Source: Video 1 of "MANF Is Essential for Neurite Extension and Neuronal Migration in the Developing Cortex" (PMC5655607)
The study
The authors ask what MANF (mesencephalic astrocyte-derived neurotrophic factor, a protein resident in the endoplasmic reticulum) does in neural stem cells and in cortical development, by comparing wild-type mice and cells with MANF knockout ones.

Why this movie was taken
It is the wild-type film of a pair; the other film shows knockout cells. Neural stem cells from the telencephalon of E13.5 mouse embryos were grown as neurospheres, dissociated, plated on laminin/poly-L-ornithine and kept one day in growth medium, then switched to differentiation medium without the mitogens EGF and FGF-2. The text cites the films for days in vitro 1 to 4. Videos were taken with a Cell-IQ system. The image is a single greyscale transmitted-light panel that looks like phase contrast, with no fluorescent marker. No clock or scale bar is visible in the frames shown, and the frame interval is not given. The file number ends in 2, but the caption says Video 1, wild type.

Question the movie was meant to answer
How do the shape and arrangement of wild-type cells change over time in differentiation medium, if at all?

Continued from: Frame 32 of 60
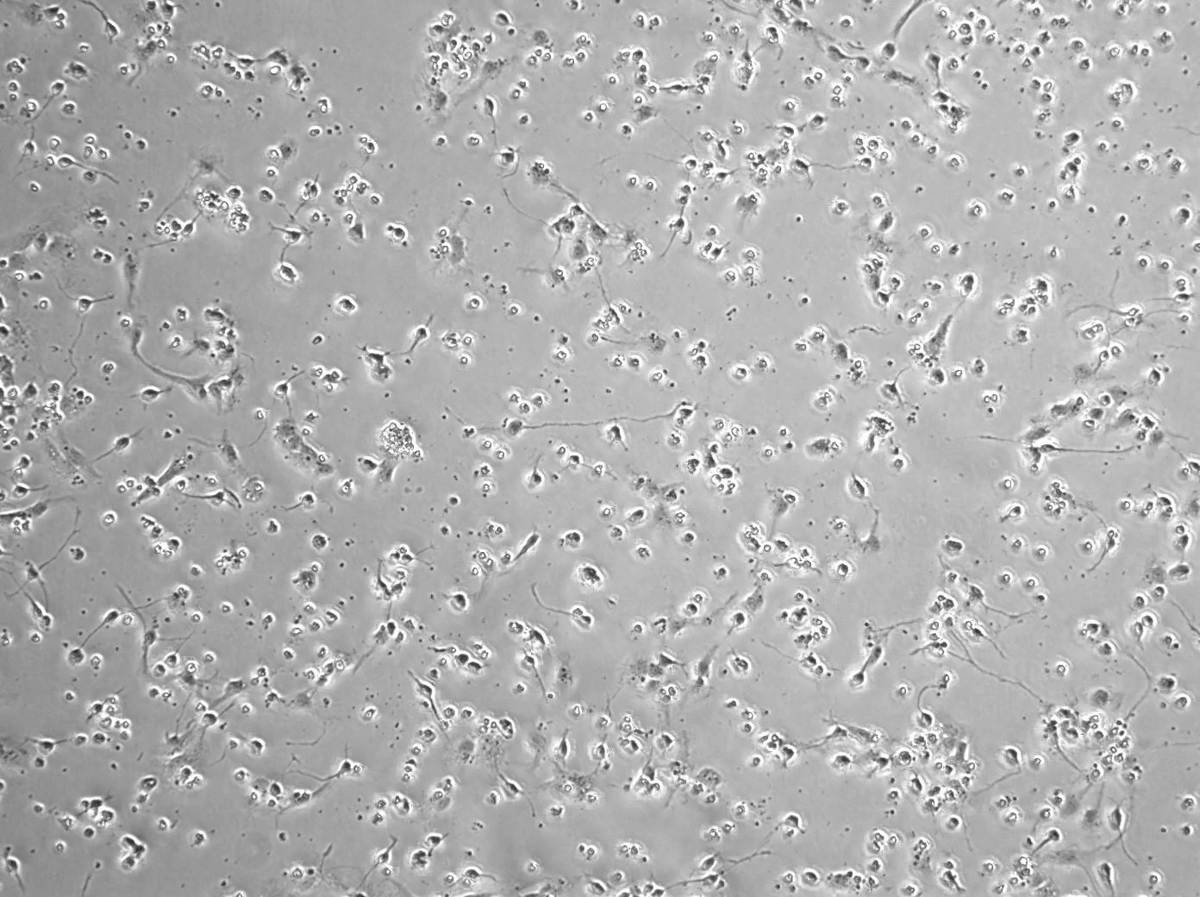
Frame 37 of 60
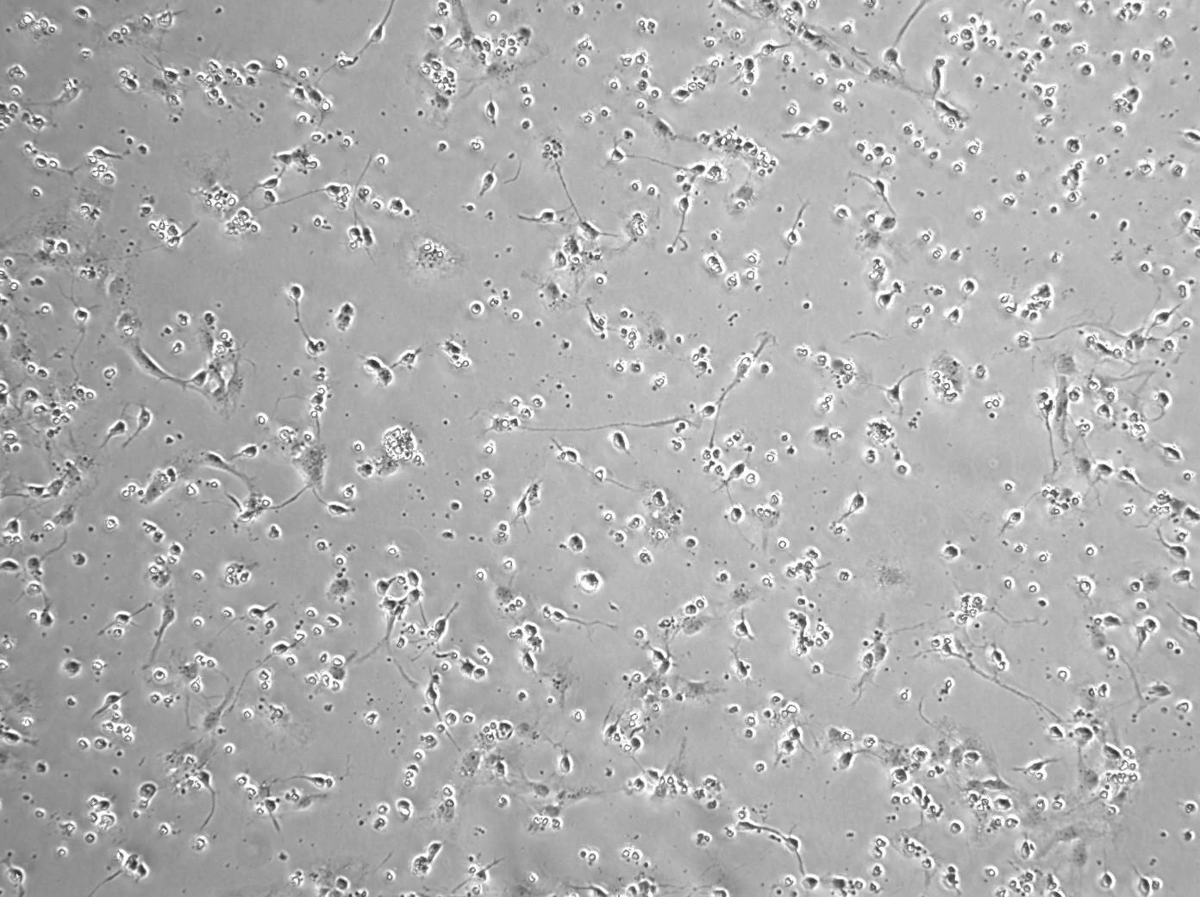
The wild-type cells keep their anchored shafts while the bodies around them move, so a few long processes are outlasting the cells' positions. The straight central process stays, although its leftward tail is lost and a spindle near its other end now reaches away at an angle. The long diagonal process at lower right also lasts, probably held by microtubules and laminin adhesion. The arc, by contrast, loses its upper arm late in the interval and becomes shorter.

The broad cell that thinned to a strand does not rebuild its lower connection. Another broad, granular cell, closer to the granular clump, stays spread while a compact cell appears at its lower end and becomes a spindle. Only at the end do thin processes join this second group to the cluster on its left, so the two broad cells behave differently.

Right of centre, a tapered cell gives way to a faint granular patch, possibly lysis, though extreme flattening could look similar. Round cells remain abundant, but larger phase-dark bodies have thinned out across the field to about a third of their starting number, as cells shrink, flatten to low contrast or are lost. The links are still local.

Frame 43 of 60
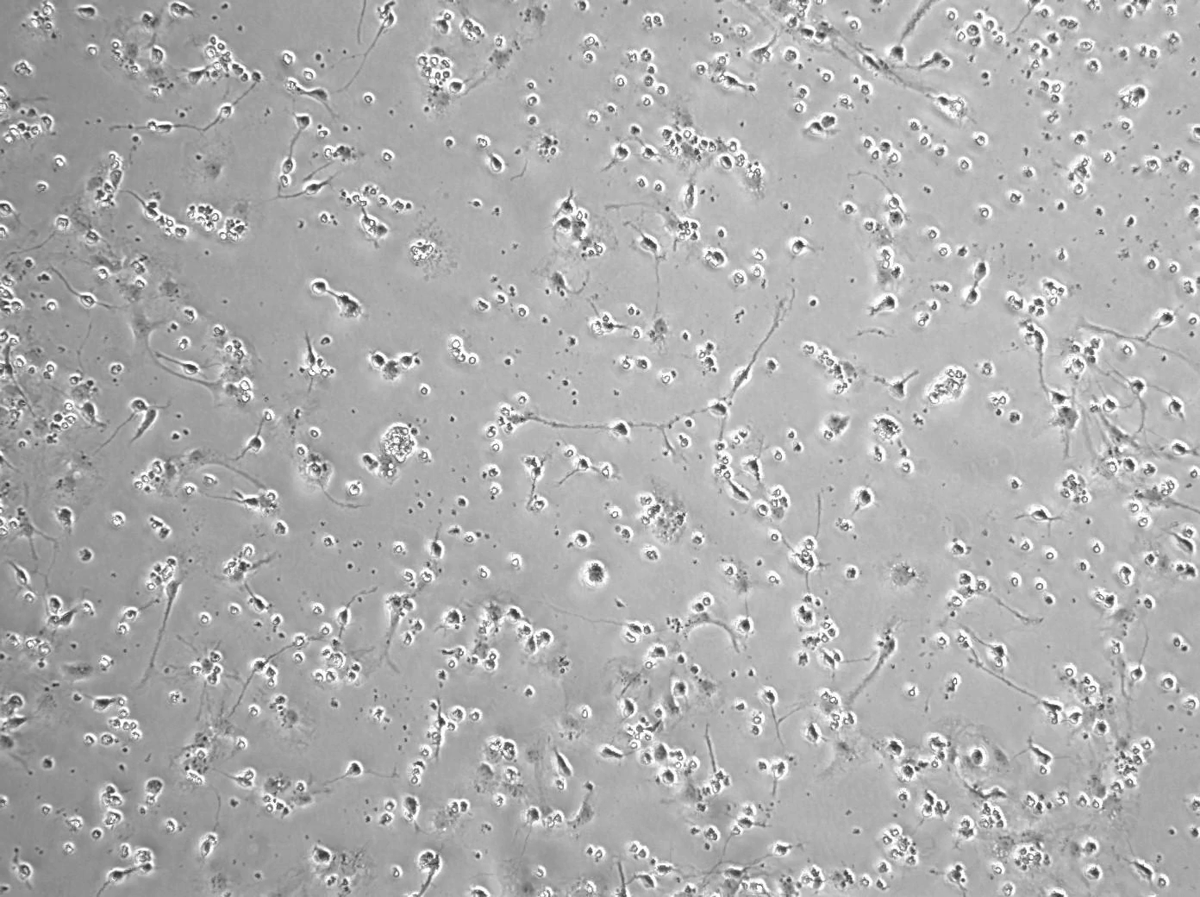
The wild-type cells keep cycling between long and compact forms, so even conspicuous elongation is often reversible. Above the broad granular cell, a paired body-and-process structure lengthens downward, shortens, lengthens again and ends as two adjoining bodies. This pattern fits repeated actin-driven extension and myosin-driven pulling, with one cell probably sliding along the other's process. The left-hand arc holds: a spindle that had been lying along it moves off into its concave side, while the arc itself still runs from a branched cell at its upper end to the round-cell group at the other. The broad granular cell also loses its links to the left-hand cluster and becomes more compact, so that connection was only temporary.

The straight central process persists, with a compact neighbouring cell now touching it, and the angled process at its far end reaches farther. Microtubules and laminin adhesion probably stabilise both. A tapered lower-left cell and the diagonal lower-right process also last. The faint granular patch right of centre stays in place without recovering a spindle shape, favouring residue from lysis, although a flattened cell remains possible.

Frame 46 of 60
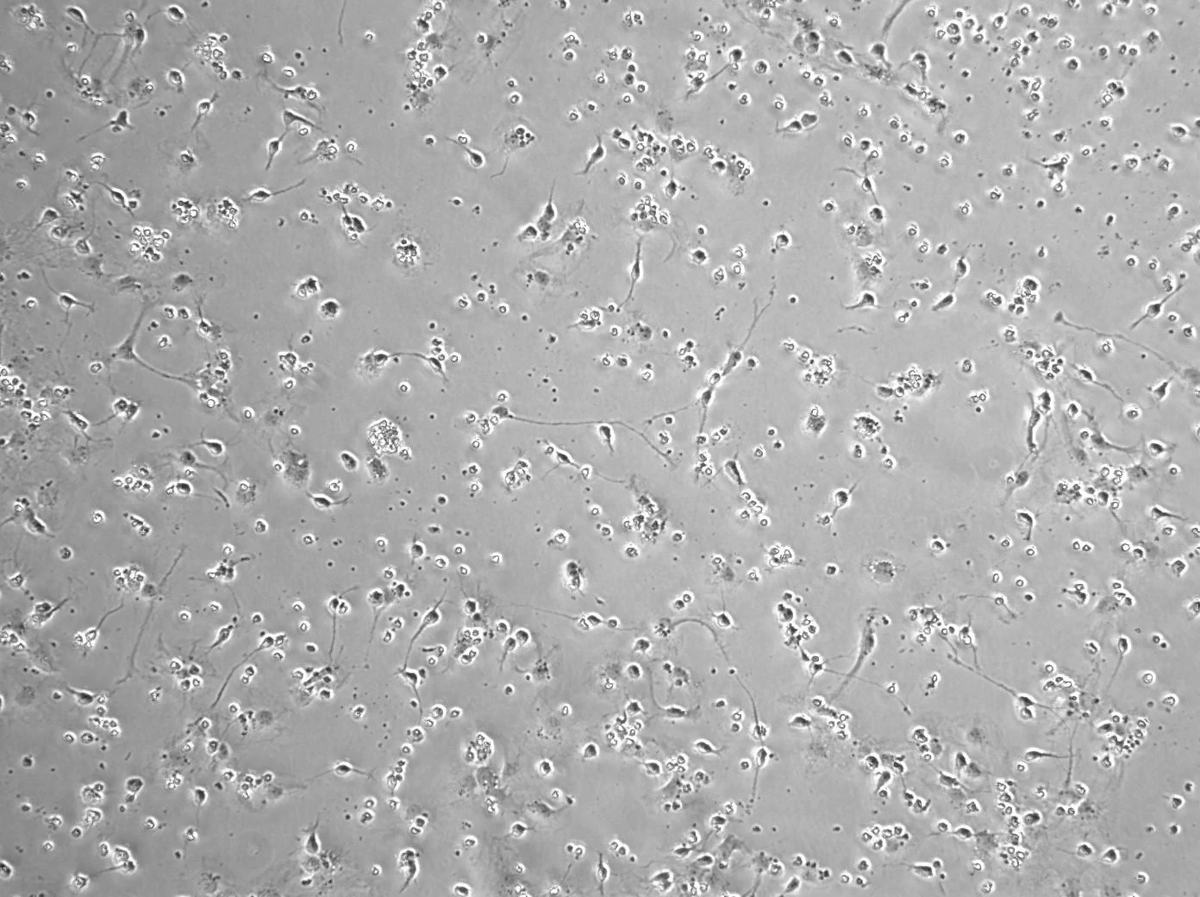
The wild-type cells are separating from their partners while still holding long shafts, so shared structures resolve into individual polarised cells. Below the granular clump, a broad cell group splays into several strands, opens into two main shafts, and ends as separate cells with roughly parallel processes pointing toward one round-cell cluster. This fits tightly apposed cells pulling apart by actomyosin traction, perhaps while their tips keep the same anchorage. Similarly, the compact cell at the edge of the broad granular cell moves off as a spindle, leaving the flattened cell in place but still joined to it by a thin process.

The tapered lower-left cell stays anchored but thins and adds an upward arm, suggesting stretch or redistribution of cytoplasm rather than growth alone. The branched cell at the upper end of the left-hand arc redraws its upper and lateral arms while the arc holds.

The straight central process persists, and cell bodies shift along its angled neighbour, probably using it as a track. A long curved link in the lower centre appears only at the end, so its stability is unknown.

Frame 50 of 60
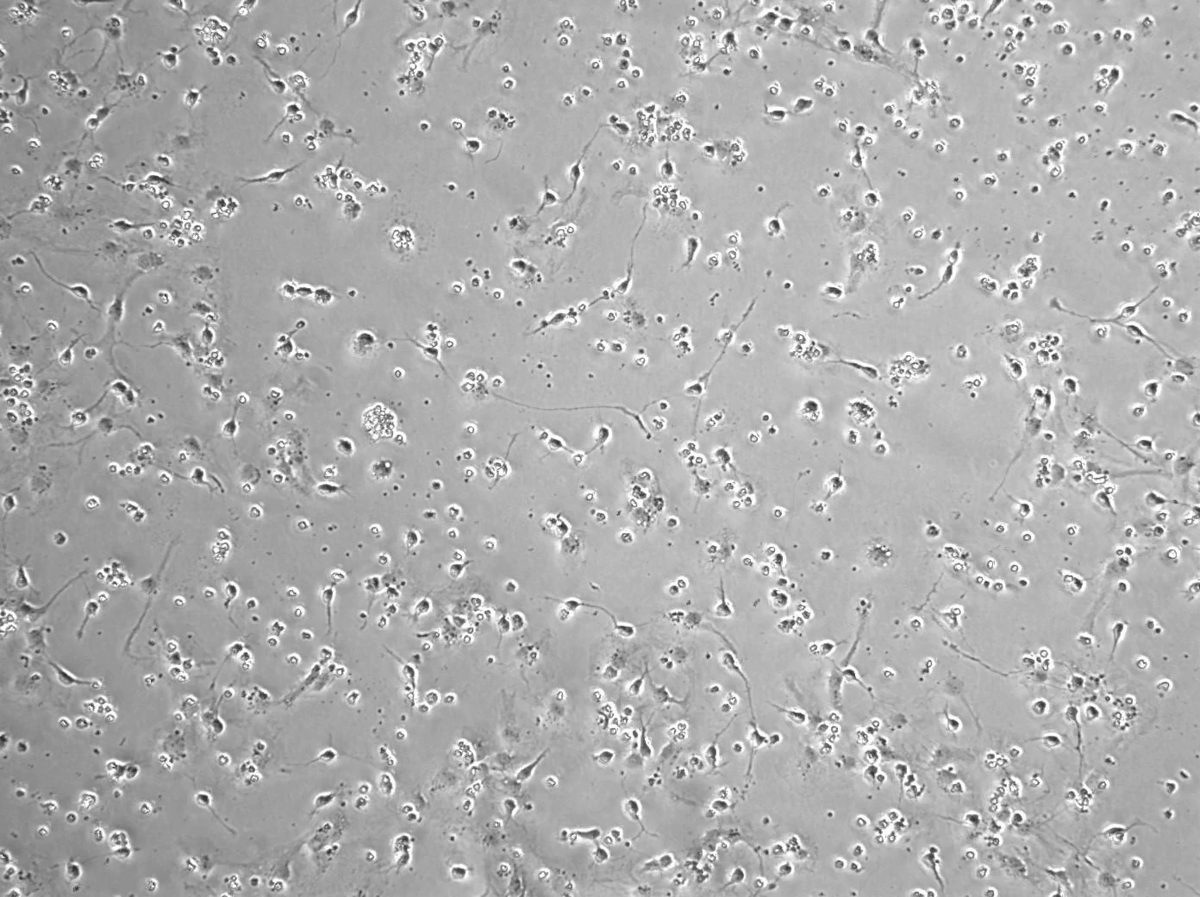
The wild-type cells are moving bodies along shafts that stay put, and some apparent branching comes from this traffic. Below the upper-central round-cell cluster, a cell ends farther along its strand, leaving a long process back toward the cluster, as expected when actomyosin moves the soma between anchored tips. Toward the right edge, a cell draws out a tapering process several cell bodies long in a single step and then keeps it; bodies gathered at its upper end make a three-armed outline, though overlapping cells could produce the same shape.

The straight central process persists, but by the end its contact with the angled neighbour is gone. A teardrop-shaped soma that lay on the bridge between them now sits against the neighbour's lower part, with a small rounded body midway up the same shaft. The lower-left cell keeps both arms with its soma nearly still, so its upward arm has lasted.

One parallel process below the granular clump repeatedly changes which end carries the body, favouring shuttling or exchange of cells over fixed polarity. The spindle near the broad granular cell slides back to it once along its connecting process and out again. Round cells remain abundant, and links are still local.

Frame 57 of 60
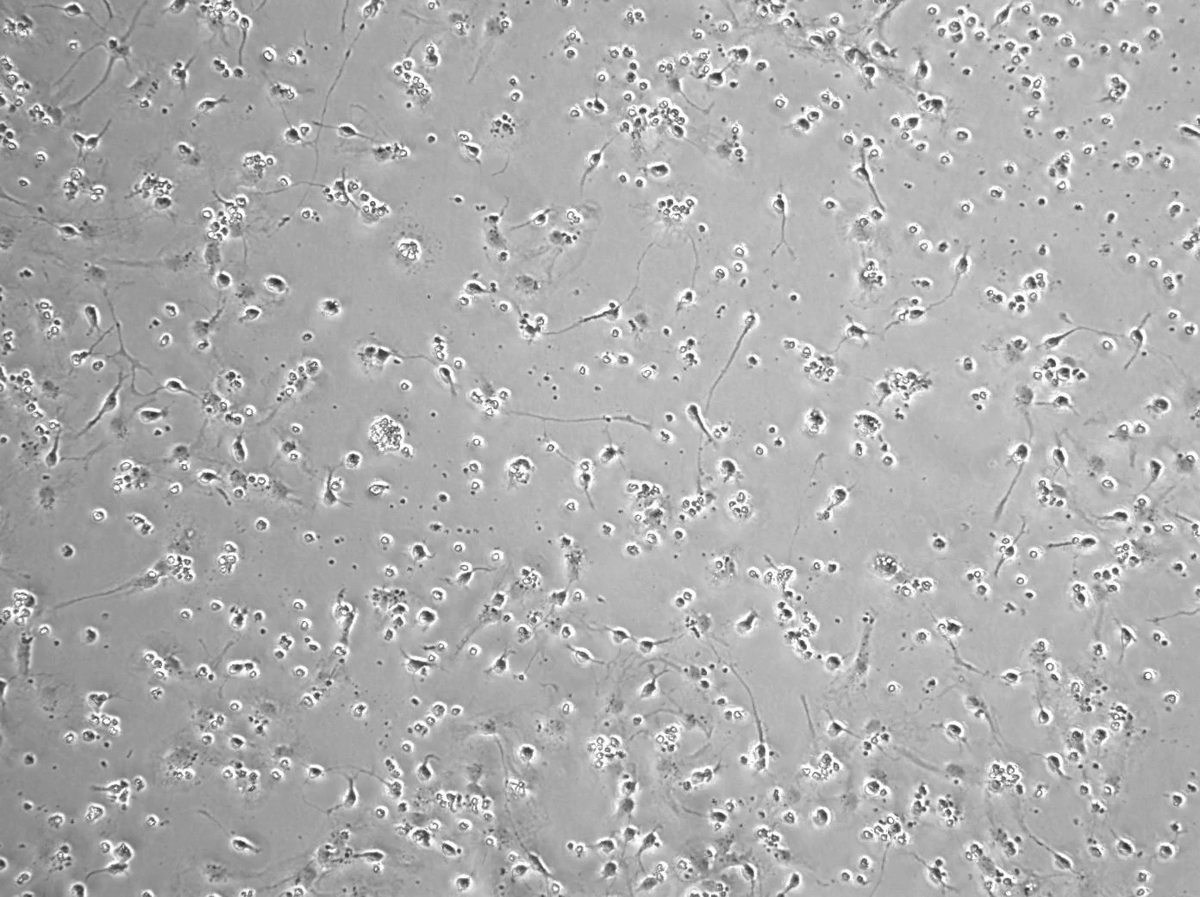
The wild-type cells keep sending their somata along processes that are already in place, while other cells give up their polarity altogether. At the lower left, a left-edge cell that had already stretched a process to the neighbouring round-cell cluster now moves its soma along it, from the edge to the cluster, and leaves a long taper behind. The upright cell on the cluster's other side loses its arms over the same time points and becomes a broad, granular patch, probably by flattening, so the upward arm I described as lasting was not permanent. Between them, a small spindle loses both processes and becomes a round cell that stays put, so some of the abundant round cells were polarised earlier.

The small rounded soma midway along the angled central shaft moves to its upper tip and stays there, leaving the shaft trailing, which strengthens the case for actomyosin-driven movement between anchored ends. The teardrop cell at the shaft's foot remains, and swings into a spindle at the end. The straight process remains.

Below the upper-central round-cell cluster, the soma on the older strand shuttles between the end near the cluster and the far end, several cell bodies apart, from one time point to the next. A second cell now points a process toward the same cluster, suggesting shared anchorage. In Schwann cells on laminin, nuclei also travel from one end of a process to the other (PMC3522601). No field-wide network has formed.

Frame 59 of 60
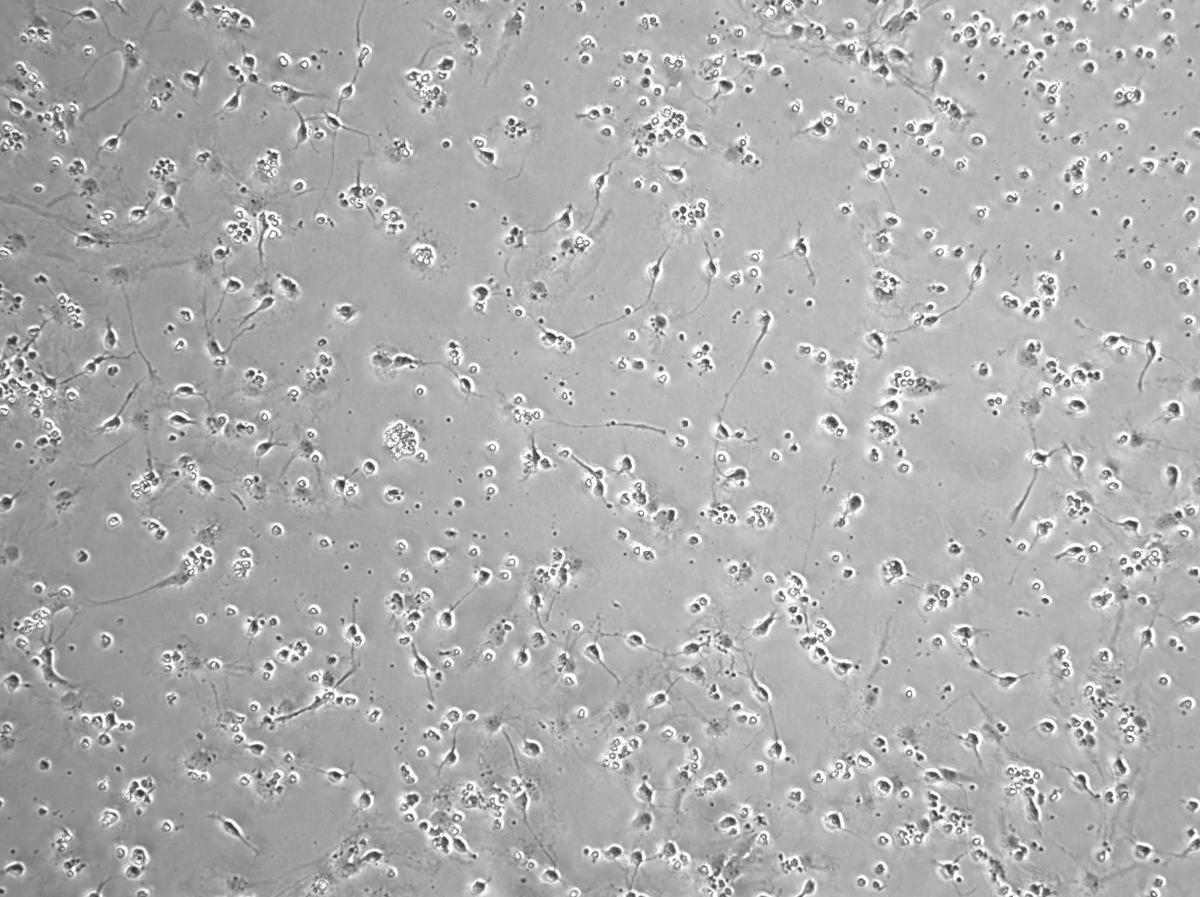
The wild-type cells are still shuttling their bodies along anchored processes. Below the upper-central round-cell cluster, both cells pointing at it advance toward it, mostly in the last step, and the older one leaves a long tail back along its path. This supports the shared-anchorage idea: the leading tips probably grip there while actomyosin pulls each soma forward. The older cell has now made this trip in both directions, so its strand acts as a two-way track, or more than one cell is using it.

In the lower left, an upright spindle stretches, bends and ends as a thick arm pointing sideways, joined by a thin strand to a compact body with an upward process. One cell redistributing cytoplasm, or two cells sliding apart, would look alike. The long taper nearby holds its axis, trailing back from the cell that reached the round-cell cluster, and a cell at the left edge becomes a curved, branched form.

The straight central process and the upper-tip soma of its neighbour persist. Round cells remain abundant, so the culture nears the film's end with local, changing links rather than a field-wide network.

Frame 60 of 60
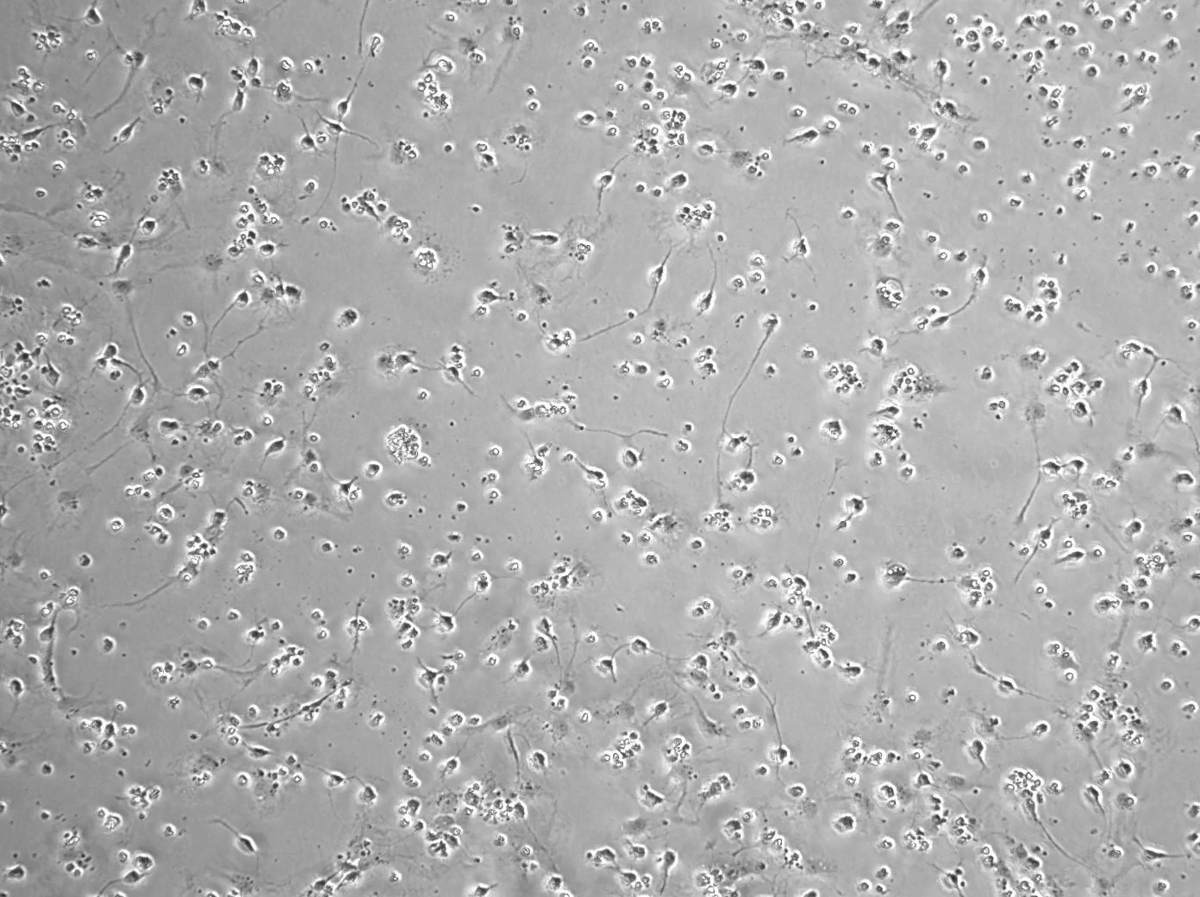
The wild-type cells end the film still moving their somata along processes they have already laid down. Near the left edge, left of the granular clump, a spindle's soma now sits close to where its upper process ended, with a long tail trailing behind. The tip probably held on laminin while actomyosin pulled the nucleus and soma forward, although a second cell could have replaced it.

Below the upper-central cluster, the second cell's soma has moved away while its process still points there, so travel is reversible for it too; the older cell holds position. Toward the right edge, bodies sit beside the long shaft, favouring overlapping cells over my three-armed cell. The lower-left thick arm has thinned, while the central shafts persist.

Overall, a minority repeatedly elongates and regroups, round cells remain abundant, and no field-wide network has formed. Lineage and MANF's role cannot be judged from this film alone.

